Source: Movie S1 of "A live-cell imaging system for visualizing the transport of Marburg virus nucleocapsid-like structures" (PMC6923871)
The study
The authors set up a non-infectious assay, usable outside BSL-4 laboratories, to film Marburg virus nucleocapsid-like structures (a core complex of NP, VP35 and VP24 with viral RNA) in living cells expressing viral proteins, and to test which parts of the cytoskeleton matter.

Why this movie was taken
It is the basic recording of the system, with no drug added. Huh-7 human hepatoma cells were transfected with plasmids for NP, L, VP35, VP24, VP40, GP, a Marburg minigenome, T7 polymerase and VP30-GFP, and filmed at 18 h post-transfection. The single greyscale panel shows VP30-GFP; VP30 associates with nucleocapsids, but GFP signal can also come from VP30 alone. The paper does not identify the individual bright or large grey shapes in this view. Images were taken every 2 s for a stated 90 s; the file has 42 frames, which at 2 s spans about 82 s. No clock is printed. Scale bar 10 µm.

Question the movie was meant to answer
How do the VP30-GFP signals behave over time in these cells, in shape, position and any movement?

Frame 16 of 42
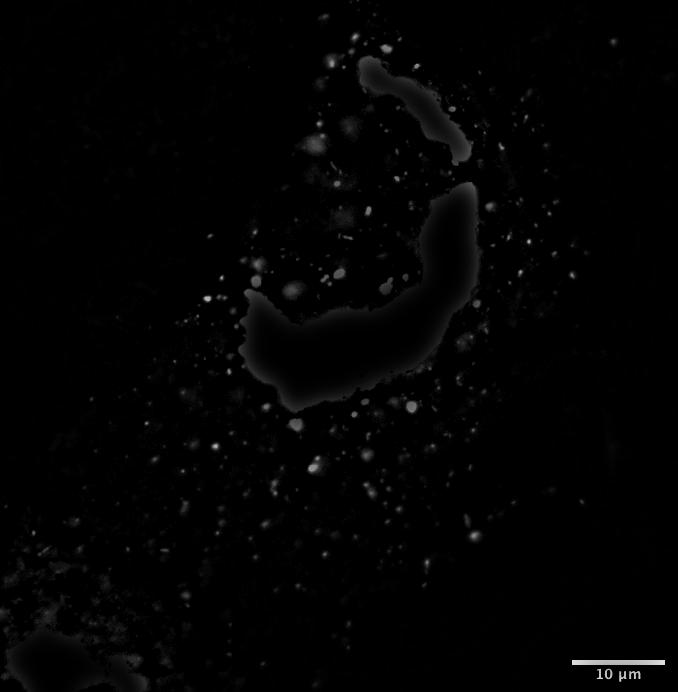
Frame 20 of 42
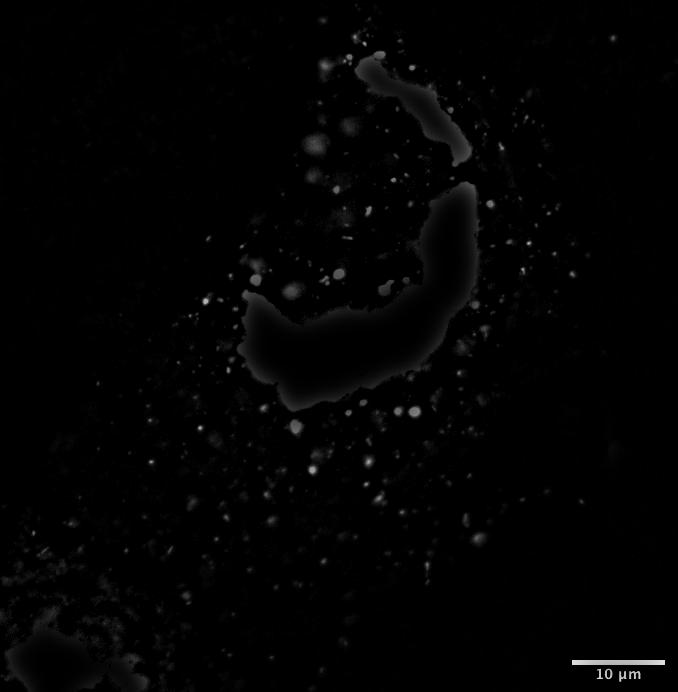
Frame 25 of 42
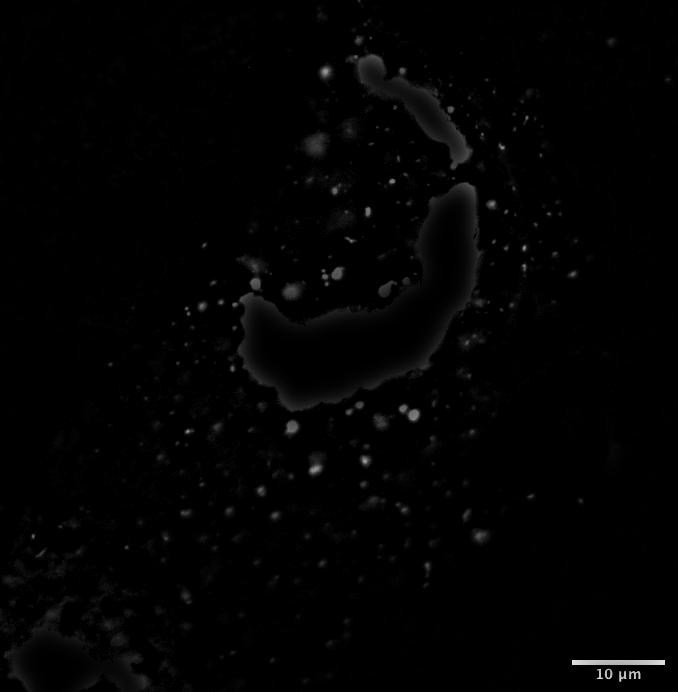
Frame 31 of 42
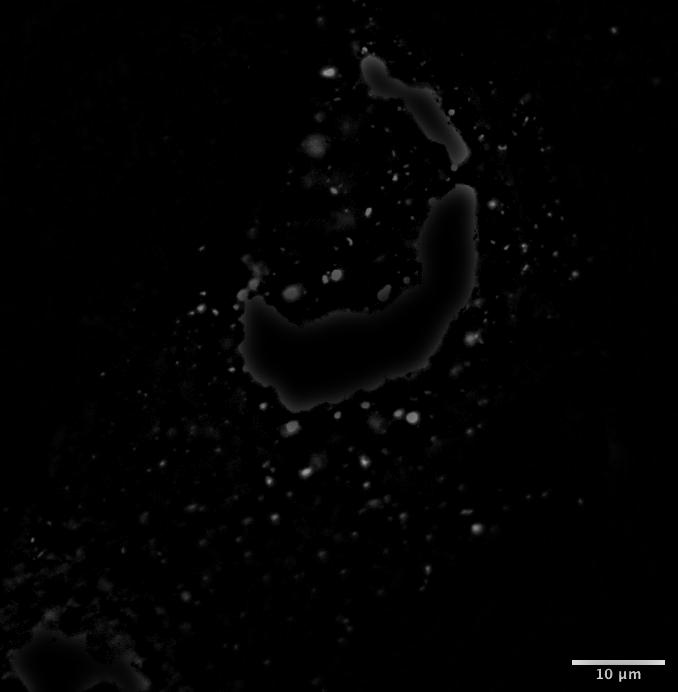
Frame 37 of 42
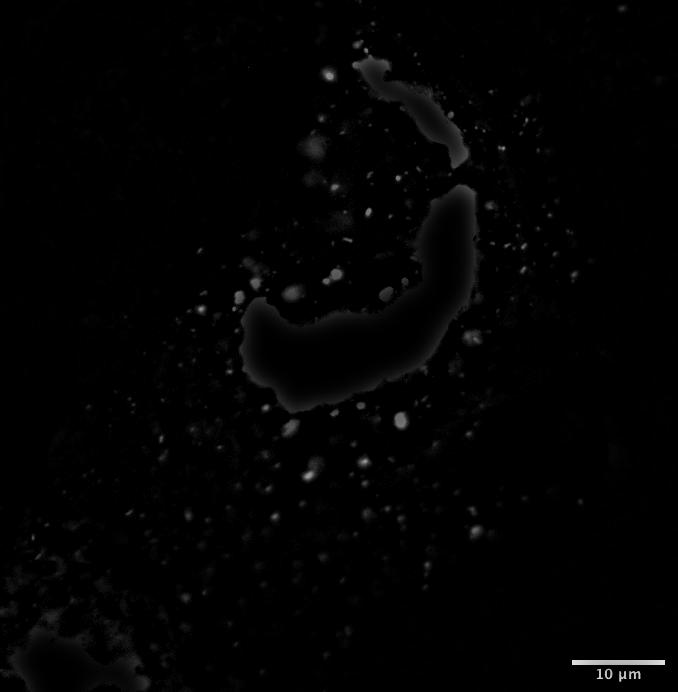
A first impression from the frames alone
One punctum makes a long run, reverses and retraces nearly the same path. Seen: the left-edge punctum travels several microns one way, turns at about frames 26-31, and runs back close to its outward route at about 0.3 µm/s (speeds from the notes). Known: filovirus nucleocapsid transport depends on actin, and tail-type polymerization propulsion normally gives curved paths without fixed tracks. Inference: retracing one line suggests guidance along an existing bundle with opposed polarities or a switch of driver. The punctum could instead be a vesicle or endosome carrying VP30-GFP, reversing on microtubules.

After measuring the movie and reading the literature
Viral core speck turns and retraces its route
One glowing speck, thought but not shown to be a Marburg virus core, ran about 9 micrometres along the edge of one cell, turned without a visible pause and ran back along nearly the same curved route; shorter retraced runs were seen for 3 of 11 tracked specks in one cell treated with a microtubule drug.

What is missing comes first: no file shows actin, microtubules or a second nucleocapsid protein, so guide, drive and identity are untested. The call budget is spent and no further test can be run.

Filovirus nucleocapsids are thought to be pushed by actin polymerising at one end (33). A particle that runs out, turns and comes back along its own route asks whether the drive is tied to one end and whether something guides the path.

The observation holds for 1 of 25 eligible tracks in one cell. An isolated VP30-GFP spot at the outer left margin is visible in every frame (13, 14, 17). It sits almost still, moves off near frame 6, turns sharply at frame 8, runs 9.9 µm to a turning point at frame 27, then 9.3 µm back, at 291 and 311 nm/s (20). It shows no pause. No other spot lies within 1.7 µm at the turn, and its brightness holds there (16), so a swap is very unlikely. It dims somewhat later on the return. The median distance between legs is 0.19 µm, but they part by up to 0.6 µm, well beyond localisation error. It is a corridor, not one line. The return follows the bend, which random walks rarely match (35); corrected for choosing 1 of 25 tracks, that evidence is modest.

Shorter reversals occur. At 2 µm legs, 8 of 25 main tracks turn by 150° or more, but only 3 have legs under 0.3 µm apart, one unreliable. In the nocodazole cell 3 of 11 retrace within 0.08-0.22 µm (26), two of them clearly isolated (31). In the DMSO control 0 of 7 retrace closely. Cytochalasin D left no directed track, so retracing cannot be tested there. The excess of reversals fades at 1.5 µm legs, and only 1 of 10 tracks reverses at 3 µm (31).

The nocodazole cell makes a microtubule vesicle less likely, but the dose is stated inconsistently and microtubule loss is not shown. An actin-guided particle fits best, at about even odds. Tail propulsion confined by a narrow margin, with a new tail after an obstacle, is not excluded; in Ebola, actin pulses appear to coincide with direction changes (24, 38).

The paper says only that direction varied for unclear reasons (12), and Fig. 2b holds the trace as an untimed hook (39). Two-way movement is reported in intercellular bridges (27). I found no report of a retraced reversal in the passages read, but the 2013 Marburg study was not opened. Faster imaging with actin labelled would separate a guided reversal from a confined turn.

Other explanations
(a) Tail propulsion confined by the narrow cell margin, with a new tail after an obstacle and no track: about 25%. For: 0.6 µm loop after the turn, loose U-turns in main and S2, and Ebola structures whose actin pulses appear to correlate with direction changes. Against: bent return within 0.03-0.28 µm over frames 31-37; S3 retraces of 0.08 and 0.11 µm. (b) Vesicle or endosome carrying VP30-GFP on microtubules: about 15%. For: two-way retracing near 0.3 µm/s is ordinary for such cargo (established knowledge); the spot is round and near the diffraction limit rather than a resolved 0.9 µm rod; no co-label. Against: short retraces in the nocodazole cell and no directed tracks under cytochalasin D; weak, since each is one cell, microtubule loss is not shown, and the dose is given as 15 µM in Methods, 0.15 µM in the legend and 0.15 M in Results (3, 12). (c) Motion in a thin protrusion, myosin 10 out and retrograde flow back: about 8%. Against: equal speeds both ways, faster than usual retrograde flow (established knowledge). (d) Swap, drift or compression artefact: about 2% for the focal track (13-17, 20); higher for the unchecked short tracks.

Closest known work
Nearest opened: PMC7407605 (passages read): Ebola nucleocapsid-like structures with VP30-GFP in Huh7 cells; pulsing actin tails 'appear to correlate with' changes in direction. Left as new: a Marburg-system particle that reverses and retraces a bent path of about 9 µm, and short retraces in a nocodazole cell. PMC12428937 (passages read): nucleocapsids move 'in a bidirectional manner' in bridges between cells; population motion in bridges, not one particle's return in a cell margin. PMC9333320 (passages read): review; one-ended tail gives directional transport, myosin 10 proposed in filopodia, microtubules unlikely. PMC12886712 (passages read): Marburg actin tails, displacement, fast non-directional movement at the periphery. PMC12607913 (passages) and PMC4199773 (passages): no retracing found in the passages read. Schudt 2013 (PMC3761630), the founding Marburg study, was not opened, so an earlier description there is possible.

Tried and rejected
Bright puncta beside the large inclusion were first mistaken for the target: they drift slowly and blur. Whole-field registration gave up to 5.9 px shift (1), regional registration up to about 5.6 px end to end (16), spot medians 1.4 px (11); registration of the small left window failed (16). Both usable drift corrections leave the result unchanged (20). Main track 6274 is counted as a reversal but dwells near a bright body and is not relied on. S2 track 5198 is a wide U-turn, not a retrace. S3 track 3522 has neighbours and is less secure than 4781 and 3998. Several further main-movie reversals (6317, 2463, 3564, 4290) were not checked by eye. Longer legs leave few tracks: at 3 µm, 1 of 7 in main, 0 of 2 in S2 and 0 of 1 in S3.

